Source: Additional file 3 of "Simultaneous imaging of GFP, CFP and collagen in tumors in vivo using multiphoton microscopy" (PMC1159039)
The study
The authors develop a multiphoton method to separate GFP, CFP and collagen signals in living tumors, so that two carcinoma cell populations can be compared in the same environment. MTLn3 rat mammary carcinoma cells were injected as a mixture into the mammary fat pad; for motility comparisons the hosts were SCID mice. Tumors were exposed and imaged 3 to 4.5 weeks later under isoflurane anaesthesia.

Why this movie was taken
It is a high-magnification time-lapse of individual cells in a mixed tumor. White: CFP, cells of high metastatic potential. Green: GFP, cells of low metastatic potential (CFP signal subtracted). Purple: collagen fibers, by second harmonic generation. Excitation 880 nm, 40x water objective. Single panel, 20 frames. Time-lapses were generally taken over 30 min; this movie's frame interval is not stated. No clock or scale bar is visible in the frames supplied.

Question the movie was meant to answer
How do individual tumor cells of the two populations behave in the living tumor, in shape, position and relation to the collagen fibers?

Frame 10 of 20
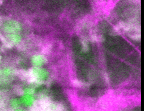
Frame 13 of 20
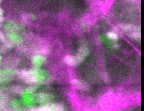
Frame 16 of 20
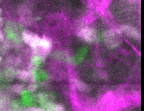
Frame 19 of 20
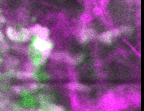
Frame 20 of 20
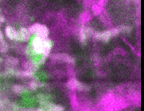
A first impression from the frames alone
The same hooked route is used again, with a third finger forming at its entrance. Seen: the curved outline of the first crawler at frames 13-14 is nearly reproduced by a second strand at frames 17-18, after the first had cleared the compartment at frame 15. At frames 19-20 a new downward finger forms where the first one started. Inference: the cells follow a fixed physical channel or shared cue, giving repeated single-file passage. Streaming of tumor cells and macrophages along fibers is known in mammary tumors, but repeated use of one bend and one crossing point suggests a matrix gap or a thin vessel or perivascular path not identified here.

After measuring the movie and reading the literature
Tumor cells reuse one bent path
In a living breast tumor, a cancer cell squeezed along a bent path across a collagen band and, after the bend had emptied for one frame, other cells took almost exactly the same path; the authors reported this themselves, but a green-labeled object, probably a cell of the less mobile type, seems to have used it too.

A cell in this tumor pushes a finger down through a dark compartment, turns, crosses a thick collagen band and reaches a nest of tumor cells. The first reader noticed that another strand later took the same hook. That is right, for one route in this movie with two fillings. Collagen moves at most 0.3 px between frames, so outlines compare directly. The first front advances through frames 10-15. At frame 15 the bend is empty (signal 60, below its level before any passage), and one frame later it is full. The new centreline lies a median of 1 px, about 0.6 um, from the old one, with overlap 0.67-0.81. Only the compartment and bend emptied; over the band the first cell's rear was still leaving.

Two details change. The refill begins at frame 16, not 17, and starts green only: 48 above its surroundings in green, -4 in red/blue, where CFP would show. By frame 18 both are raised. The first cell's green and red fronts agreed within 1 px, so channel lag is unlikely. I read this as three objects: CFP, GFP-only, CFP. Green-only patches step along the route in frames 13-16. Against this, the green object would have to cover about 30 um in one interval, faster than the paper's 8 um/min, and green-only patches also occur in the nest. It may have come from another depth, or be an autofluorescent host cell. The 'third finger' is a lobe of 2-4 px in the last frames; no third passage of it is seen.

The 20x movie repeats the behavior: two white cells follow one another on one path, and white, green and white objects on another. Those paths were picked by eye, without a random-path control.

As a discovery this is taken. The paper says motile cells often followed the same path, calls it the first direct observation, and offers a gap in the matrix or a chemical relay as reasons. Fig 4D is this movie, with two outlined cells and an arrow along the hook. Later work describes streaming mammary tumor cells with macrophages. What remains is the green strand, visible but unmarked at 6 min. If it is a GFP tumor cell, a low-metastatic cell shared the route in this event; I put that at even odds.

Seen: reuse of one route and the change of colour. Untested: what fixes the route, and what the green object is. No vessel label, depth series, macrophage label or raw channels exist to decide.

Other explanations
1) One continuous cell or process leaving focus at frame 15 (about 7%). For: single plane, nearly identical outline, only one empty frame, and the band part never emptied. Against: the rear of the first strand is seen moving left at frame 15, and the new filling has no CFP signal at frame 16. 
2) A fixed vessel or duct filling with fluorescent material (about 3%). Against: advancing front in frames 10-15 and retreating tail in frames 18-20. A vessel wall or perivascular space as the guide remains open. 
3) Channel lag or unmixing fault making the green phase (about 15% for that detail). Against: green and red fronts of the first cell agree within 1 px in frames 10-14; no global colour jump at frame 16. For: red over the band falls below its pre-passage level (inside the outline -35, outside -28 versus frame 12), so part of that fall is not specific to the strand; subtraction cannot be redone. 
4) The green object is an autofluorescent host cell (about 25%). For: high apparent speed; streams with macrophages are known. Not excluded. 
5) Drift, repeated or spliced frames: rejected.

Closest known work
PMC1159039 (source, opened): nearest; same movie, same claim, same two explanations. Left as new: the green strand on the route, unmentioned in text and legend. 
PMC8234170 (opened at passages): fast streaming of mammary tumor cells on collagen fibers, alternating with macrophages; same kind of behavior, but the passages read do not describe cells of two metastatic potentials reusing one bend. 
PMC5946803 (opened at passages): streams of tumor cells and macrophages toward vessels; same kind, with macrophages and vessels identified, which is not possible here. 
PMC9110550 and PMC12998415 (abstracts only): collagen channels or gaps guide invasion in models; a possible mechanism only.

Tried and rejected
Drift, repeated and spliced frames: rejected. Channel lag on the first cell: not seen. Global colour change at frame 16: rejected. Red fall over the band as a strand-shaped shadow: not supported, since surroundings fall too. Third passage: not supported. Automatic tracking in S1: failed; replaced by kymographs on chosen paths. Literature: eight searches, no paper found describing the mixed train; they match titles and abstracts only, so absence is weak evidence. My earlier draft said ten searches; eight is correct.

